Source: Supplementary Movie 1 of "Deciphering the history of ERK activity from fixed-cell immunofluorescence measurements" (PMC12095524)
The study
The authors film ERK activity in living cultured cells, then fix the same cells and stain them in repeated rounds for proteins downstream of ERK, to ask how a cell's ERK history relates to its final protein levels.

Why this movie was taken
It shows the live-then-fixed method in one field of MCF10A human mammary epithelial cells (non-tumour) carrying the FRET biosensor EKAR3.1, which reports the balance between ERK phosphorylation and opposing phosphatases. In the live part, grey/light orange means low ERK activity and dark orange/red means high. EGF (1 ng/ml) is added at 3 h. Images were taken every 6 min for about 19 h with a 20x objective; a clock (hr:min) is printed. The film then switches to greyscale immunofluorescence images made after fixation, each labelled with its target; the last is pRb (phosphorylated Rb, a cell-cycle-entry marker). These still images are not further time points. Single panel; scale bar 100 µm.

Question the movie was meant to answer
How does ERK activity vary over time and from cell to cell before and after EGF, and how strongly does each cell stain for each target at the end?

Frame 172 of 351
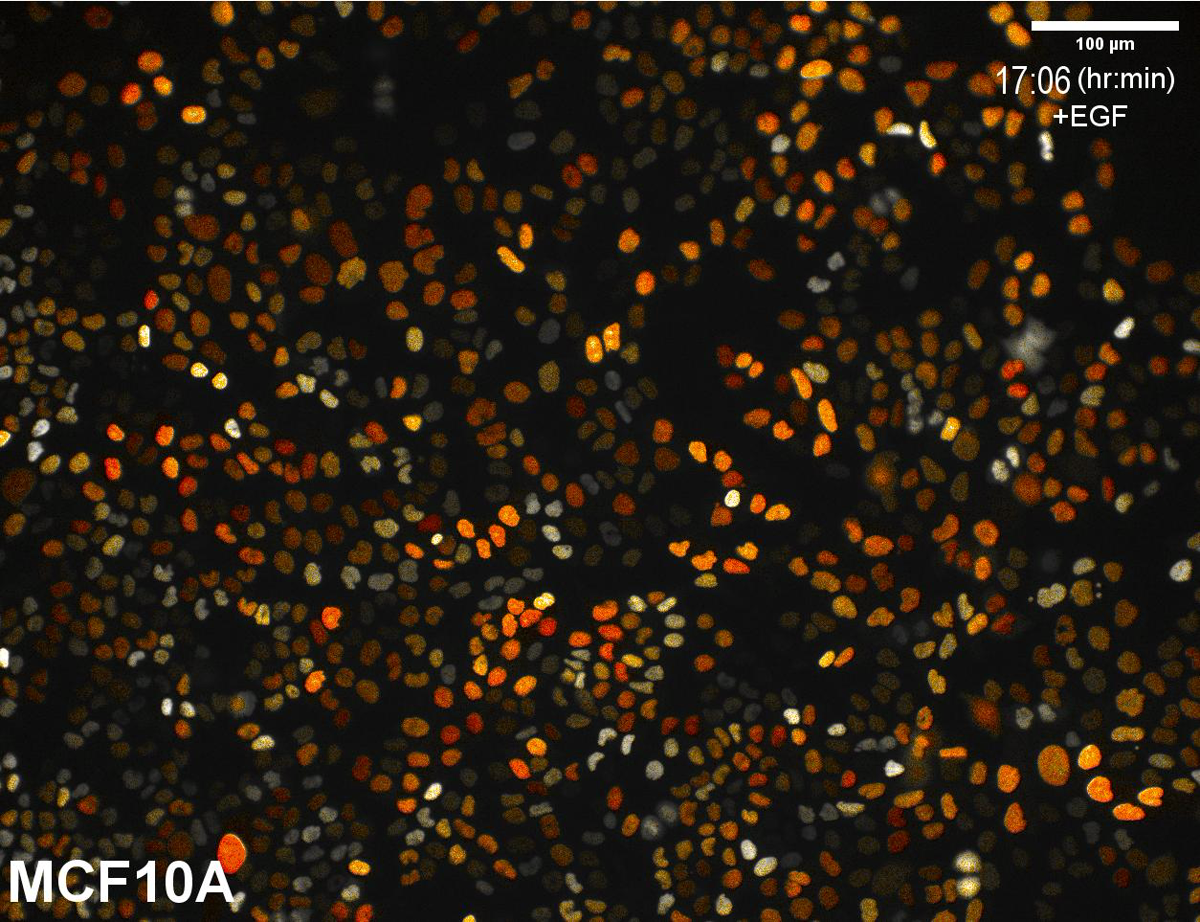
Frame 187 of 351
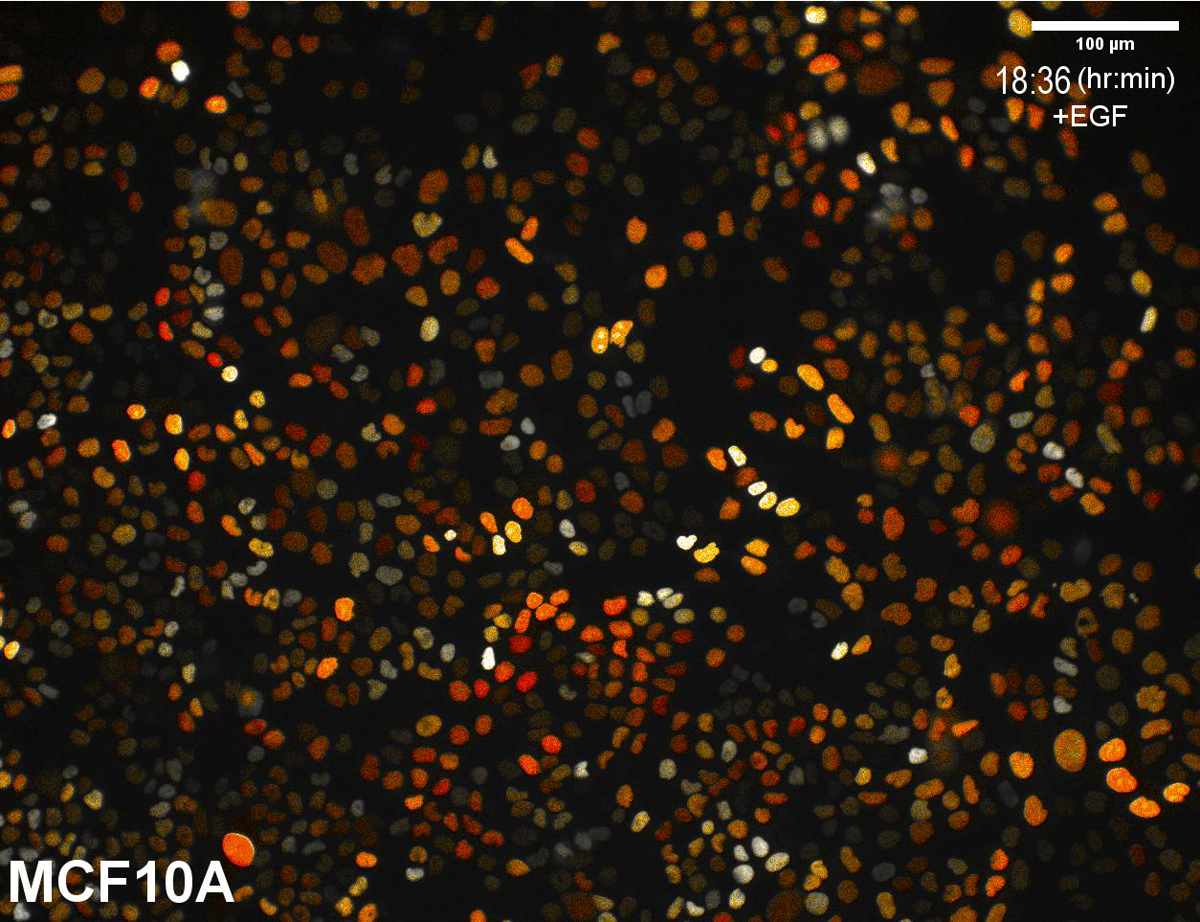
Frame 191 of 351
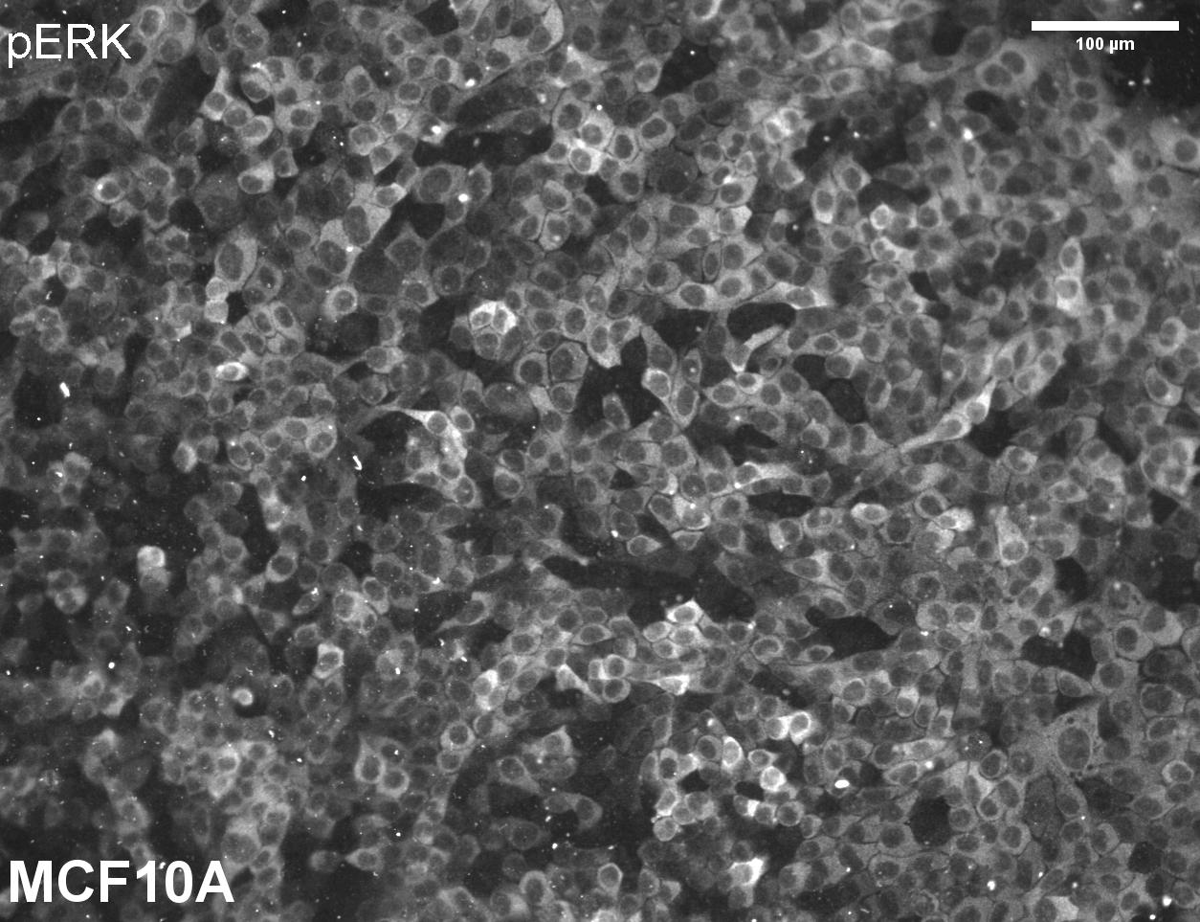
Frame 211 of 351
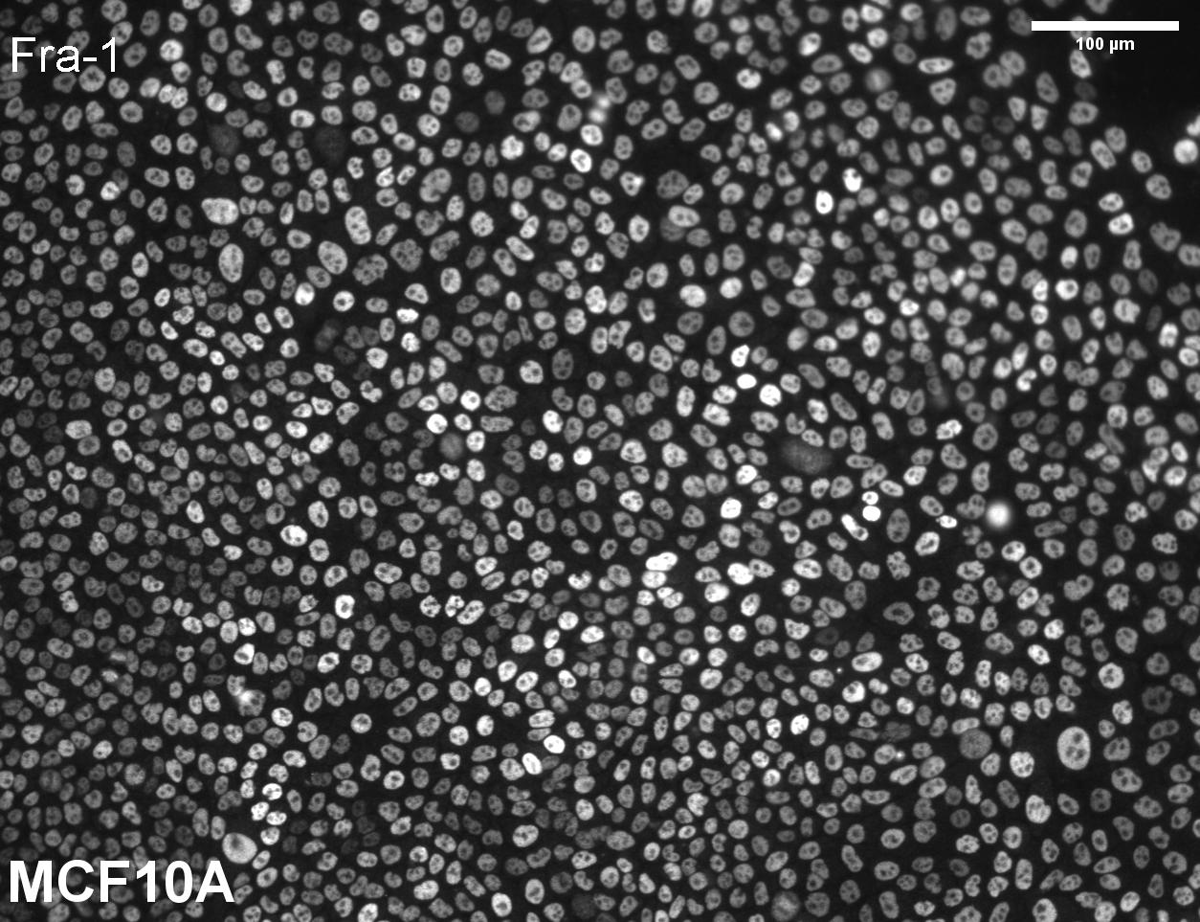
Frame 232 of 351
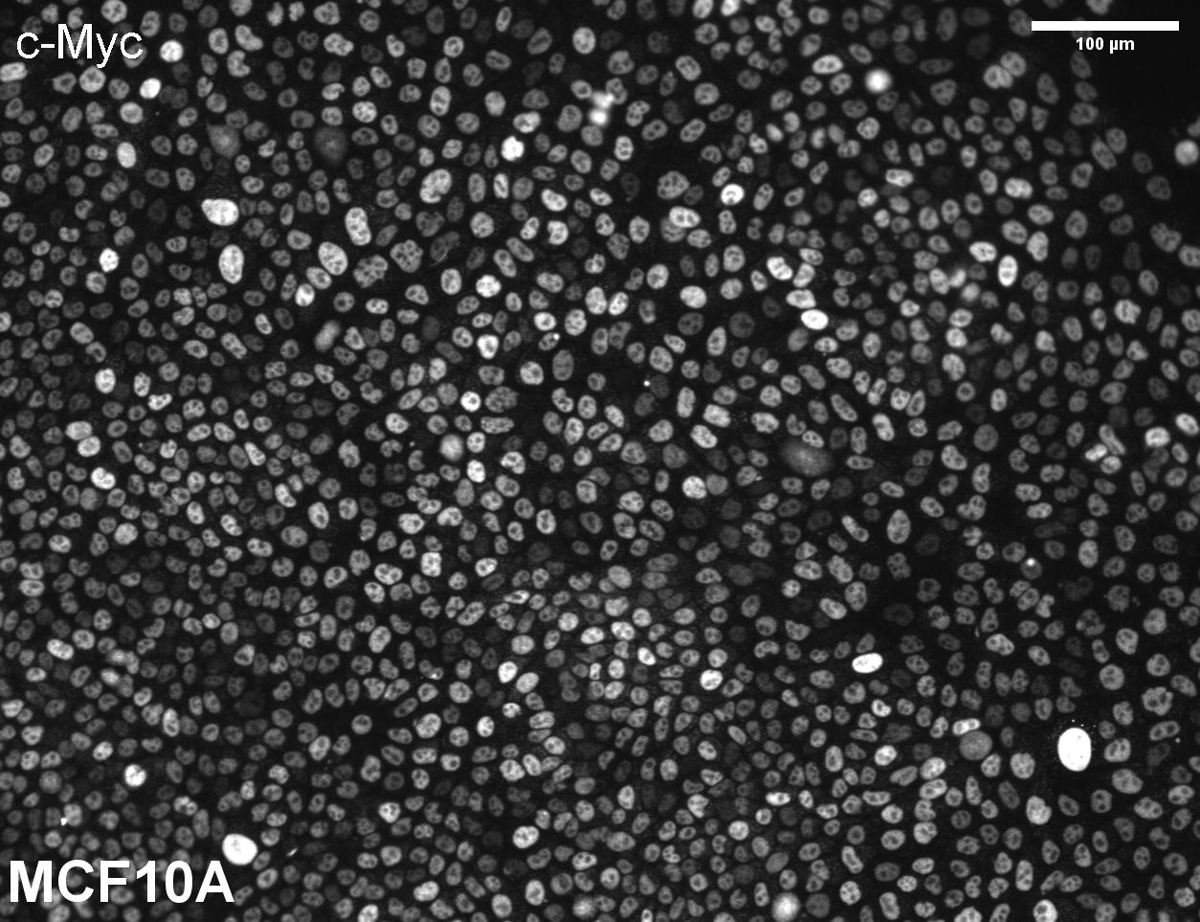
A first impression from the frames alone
Egr-1 and Fra-1 read opposite features of the same cell's ERK history. From the notes' matching of live and fixed nuclei, Egr-1 is strongest in cells whose ERK came on about 40-70 min before fixation and weakest in cells on for about 6 h or more. Fra-1 is highest in those long-on cells and follows the preceding 8 h of ERK (rank correlation about 0.46) better than the last reading (0.23). Egr-1 is a known rapidly turned-over immediate-early product, and Fra-1 is known to be stabilised by ERK. The inference is that the pair acts as an edge detector plus an integrator, so two stains on a fixed cell could separate 'just switched on', 'long on' and 'recently off', which neither stain nor pERK can do alone.

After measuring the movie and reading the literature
Egr-1 marks new, Fra-1 marks prolonged ERK activity
In one field of breast epithelial cells, Egr-1 is typically brightest in cells whose ERK switched on about half an hour to two hours before fixation and typically lower in cells on for more than four hours than in cells that are off, while Fra-1 rises modestly with time on.

First, the limits. This is one field, read from display colours. The pattern did not repeat in either testable cell line: in HCC827 Egr-1 is flat with time on, and in A549 slightly higher. MCF7 could not be matched. Those movies have lower EGF and coarser colour, so they narrow the claim to this MCF10A field rather than refute it. Raw ratios, held-out wells and timed ERK steps were not available.

Within the field the observation is real. I tracked nuclei backward and matched 554 with at least 8 h of history, 380 on and 174 off at the end. The pERK stain follows the final reading (rho 0.47). Egr-1 is low in cells on for under 0.4 h, peaks at 0.4-1.2 h (median 94, n=97), and is 14-22 in the 143 cells on for at least 4 h. Fra-1 rises modestly, 90 to 124, and follows the 8 h mean (0.40) better than the last reading (0.28).

The Egr-1 decline with on-time (n=348, rho -0.58) survives adjustment for density, position, brightness, nuclear area and pRb (-0.46); a neighbour's stain gives only -0.23. Cells on for at least 6 h (n=110) are lower than off cells (AUC 0.74, 0.67-0.80) and lower in all three density strata. This is a tendency, not a rule: about a quarter of cell pairs go the other way, and cells off for 2-4 h are also low (18, n=7). In sparse areas newly-on cells do not exceed off cells.

So Egr-1 as a marker of recent onset that declines, and Fra-1 as a weak integrator, are supported here. The claim that the pair separates newly-on, long-on and recently-off is not: balanced accuracy is 0.58 against 0.57 for Egr-1 alone, while Egr-1 with pERK gives 0.71 (321 cells). Cause is untested: feedback, turnover and standing differences between cells all remain possible.

The source already states the headline, ties Egr-1 to the ERK derivative, and infers history from combined stains. EGR1 decoding of pulses was reported in PC12 cells. What I did not find is the dwell-time profile and the lower Egr-1 in long-on than off cells. The paper's pooled data point the other way, with high Egr-1 in its long-term cluster and a positive correlation with mean ERK; pooling of doses and MEK inhibitor could explain this, which is inference. Figs 1 and 5 were read by legend only, and the supplementary figures were not available.

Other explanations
(1) Static cell differences: cells with sustained ERK are a subpopulation with low Egr-1. For: they are sparser (median neighbours 14 vs 17); ERK index correlates 0.64 with reporter brightness, so 'on' calls are partly brightness calls; new-on Egr-1 depends strongly on density and in the sparse stratum (28, n=10) does not exceed off cells (39, n=34). Against: the trend survives adjustment, Egr-1 does not correlate with brightness (-0.01), and Egr-1 peaks at a specific delay from onset. About 20% as main cause; likely a contributor. (2) Local bursts in crowded patches. For: nearest-neighbour swap keeps rho -0.23. Against: own history gives -0.58. Contributes. (3) Display, tracking or registration artefact: 0.5-1.9% of pixels saturate in the stains, and tracks were not checked by hand; swaps should mostly shorten on-runs and weaken the effect. Registration and the pERK control argue against it. About 5%. (4) Cell-cycle age: pRb hardly varies with run length and was adjusted for, but divisions were not scored; not fully excluded.

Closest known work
Nearest: PMC12095524 (source, opened): same cells and stains, same recent-vs-integrated reading, and the proposal to combine stains. Left as new: the single-cell dwell-time profile and the lower Egr-1 in long-on than off cells, in one field. PMC3587639 (opened by keyword): PC12 cells, pulsatile ERK selectively decoded by EGR1 rather than c-FOS; same Egr-1 preference for pulses, but over 180 min, with no Fra-1 passage found and no same-cell ERK history. PMC5448165 (listing only, a check, not opened): immediate-late genes decode ERK duration in HEK293. PMC5226839 (listing only, a check, not opened): transient vs sustained ERK and Egr1 in PC12. The source's Introduction cites earlier work that Fra-1 integrates while c-Fos and Egr-1 respond maximally to pulses; those cited papers were not opened.

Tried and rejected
The pair as a three-state classifier: rejected as worded, Fra-1 adds 0.01 to Egr-1; recently-off recall is 0.41 with the pair, 0.72 with pERK alone. Direct Egr-1/Fra-1 opposition: weak (raw rho -0.10; -0.02 among on cells given run length and covariates). 'All off cells exceed long-on': rejected, the 2-4 h-off bin is 18 (n=7). Onset peak in sparse areas: not seen (28 vs 39 off, n=10 and 34). Refractoriness after short gaps: only 4 cells off <=12 min; prior on-fraction rho -0.21 falls to -0.13 after adjusting for density and position. pRb as an integrator here: rho only 0.14 with the 8 h mean, unlike the source. Generality to HCC827 and A549: not found. MCF7 not matched. Two early scripts returned no result and were replaced by a check.

